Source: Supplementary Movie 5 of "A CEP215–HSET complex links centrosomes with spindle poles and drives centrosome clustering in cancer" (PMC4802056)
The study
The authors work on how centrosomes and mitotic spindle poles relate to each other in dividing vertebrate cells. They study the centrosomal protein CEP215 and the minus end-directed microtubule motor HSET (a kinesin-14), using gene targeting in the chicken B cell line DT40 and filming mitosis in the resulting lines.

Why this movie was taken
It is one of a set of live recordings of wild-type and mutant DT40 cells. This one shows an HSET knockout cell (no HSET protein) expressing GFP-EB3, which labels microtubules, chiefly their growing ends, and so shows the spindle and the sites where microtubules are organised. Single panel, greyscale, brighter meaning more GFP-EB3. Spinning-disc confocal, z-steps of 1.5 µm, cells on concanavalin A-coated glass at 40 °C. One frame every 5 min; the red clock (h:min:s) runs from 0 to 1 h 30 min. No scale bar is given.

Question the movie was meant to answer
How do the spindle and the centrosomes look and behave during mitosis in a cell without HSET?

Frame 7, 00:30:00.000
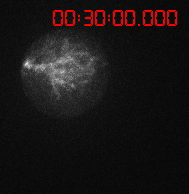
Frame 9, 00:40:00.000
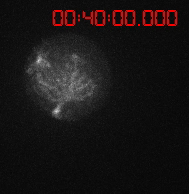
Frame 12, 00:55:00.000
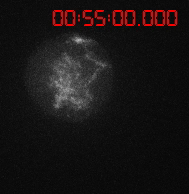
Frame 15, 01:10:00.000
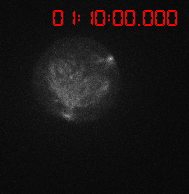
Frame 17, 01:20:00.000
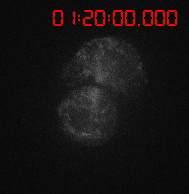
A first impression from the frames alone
One centrosome stays put while its partner circles the cortex one way, through the antipodal position and past it. Seen: read by eye about the cell centre, the unlinked focus shifts in the same rotational sense in every frame from 40 to 70 min, very roughly 110-120° in total, with the largest step between 40 and 45 min. This extends the 45° (55-70 min) in the notes. The stalked focus, whenever visible, is within about 10° of one cortical site. The pair goes from about 100° apart to roughly opposite near 50-55 min, then continues past to about 140° apart measured on the other side. Inference: if simple pole-pole repulsion or whole-cell rotation drove this, the foci should stop near opposite or move together. Persistent one-way travel suggests a cortical motor track, an asymmetric cortical pulling zone, or towing by fibres. Identity between 40 and 45 min is assumed across a five-minute gap, and depth is not resolved.

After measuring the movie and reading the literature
Loose centrosome drifts one way around the cell
In one dividing chicken cell lacking the motor HSET, a centrosome that had come off the spindle appeared to slide about 115 degrees around the cell edge in one direction over 30 minutes while its partner stayed near one spot when visible, but loose centrosomes in two related mutant cells drifted back and forth, so this may be ordinary wandering.

First, what could not be tested: depth, centriole identity, cell rolling and repetition in a second HSET-null cell. The test of direction in related cells came out against a one-way rule: 0 of 2.

During mitosis each centrosome normally stays fixed to a spindle pole. In DT40 cells without HSET the bond often fails; the source paper reports full detachment in 26% of 42 filmed cells. Where a loose centrosome then goes is not described in the parts I read.

In Movie 5 I fitted the cell edge in each frame and measured both cortical EB3 foci. The free one moves 149, 106, 92, 77, 67, 50, 34 degrees between 40 and 70 minutes: 115 degrees, 6 of 6 steps clockwise. The stalked one holds 247-255 degrees in 5 of 7 frames; at 50 and 55 minutes it is not seen at the cortex. Two points need correcting. The pair is opposite near 60, not 50-55, minutes. And 'past the antipode' holds only in projection: with both foci on the same side of the cell midplane, their real separation never reaches 180 degrees.

Is the whole cell turning? From 60 to 70 minutes the spindle body shifts +5 and +7 degrees while the focus goes -33. That argues against in-plane turning then. Evidence against me: earlier the spindle also appears to turn clockwise (-9, -22), and two long-gap comparisons give -26 and -33 at low correlation, while five others give -3 to +10. Part of the early travel may be shared. Rolling about an axis near the stalk is not excluded, and the first 43-degree link assumes identity.

Is one-way travel special? Six equal signs occur by chance 3% of the time; adding the distance gives 0.1-2.2%, selected after viewing. In two CEP215-dHBR cells, free or long-stalked centrosomes move similar amounts and reverse. That is the first reader's own refuting outcome, though in a different genotype and, in Movie 3, with repeated frames. The other HSET-null film opened gave no clear free centrosome. One wild-type spindle turned by about 90 degrees in one frame, poles together.

My reading: a centrosome released from the spindle is easily dragged along the cortex, and this cell shows a long run of such drift. The force is untested; cytochalasin D reduces detachment, which says nothing direct about movement. A directional driver is neither shown nor excluded. Movement of detached centrosomes is already mentioned for CENP-32 loss; what remains new is the measured path in one cell, not found in ten searches. 3D tracking of many HSET-null cells with a centriole marker, at under one minute, would settle it.

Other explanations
1. Pair separation on a sphere seen in projection. Same-side true separation rises from 76-84 to 119-140 deg, then stays 108-133. Mutual repulsion could explain the early half, with sideways slip later. Against: repulsion does not explain the late travel. About 15%, can coexist with the best explanation.
2. A real one-way driver (asymmetric cortical dynein, revolving actin, towing by fibres). For: sign persistence; a bent fibre near the path at 55 min. Against: no repeat in 2 of 2 sister-mutant cells, no cortical marker, the fibre is seen in one frame. About 10%.
3. Cell or spindle rolling. For: spindle best shift clockwise at 40-50 min (-9, -22 deg), direct 9->13 -26 and 12->15 -33 with low cc; and for one choice of depth signs the 3D separation is near constant, so rolling about an axis near the stalked focus is not excluded. Against: stepwise 0, +5, +7 deg at 55-70 min with cc 0.70-0.83, direct 13->15 +11, and the retained V-shaped spindle in frames 13-15. No surface marker, so not decisive. About 10%.
4. Identity swap at 40-45 min, or with the second focus in f11. From 45 to 70 min the brightest cortical focus is continuous in steps of 10-17 deg, so a swap would mainly cost the first 43 deg. About 5% for the whole track, perhaps 15-20% for the first step.
5. Normal pole turning. WT movie 1 (1 cell): axis 96, 100, 10 (=190), 38, 52 deg over frames 2-6; about 90 deg in one step (sign ambiguous), then one way into anaphase. Large rotations occur in WT, but both poles move together there.

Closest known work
Nearest opened: PMC4802056 (source): same cells, detachment and its actin dependence; no tracking of where the free centrosome goes. 
PMC11833075 (opened, passages; CENP-32/SPOUT1, human U2OS): detached centrosomes of bipolar spindles 'often migrating towards the metaphase plate'. Same: detached centrosomes relocate away from the poles. Differs: gene, cell type; no one-way cortical path in the passages read. 
PMC6597755 (opened, passages; MARK2): spindle rotation and retraction fibres, intact spindles. 
PMC4672950 (Kwon 2015; could not be opened): title, as listed in a check, says myosin-10 orients centrosomes toward retraction fibers and actin clouds; a lead only. 
PMC6037482 (search abstract only): cortical NuMA-dynein pulls spindles by microtubule gliding; a possible motor. 
Left as new: the measured one-way path of one detached centrosome in one HSET-KO cell. Ten searches returned no paper tracking such a path.

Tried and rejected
Tests the claim needs and that could not be run: depth (no z-stack), centriole identity (no centriole marker, 5-min gaps), cell rolling (no surface marker), repeat in the genotype (no movie openings left for HSET-KO movie 7), cause (no dynein or actin imaging). 
Run: cell translation removed by per-frame circle fit. Duplicate frames: none here; movies 2 and 3 repeat frames, so cannot give step persistence at 5 min. In-plane rigid rotation: against it at 60-70 min, mixed earlier and over longer gaps (-33 deg for 12->15, -26 for 9->13, low cc), so disfavoured, not rejected. WT control: movie 1 poles turn together; controls for pole turning, not free-centrosome motion. Extending the run back to frame 5 was not counted: identity through frames 6-8 is unsafe and the choice post hoc.

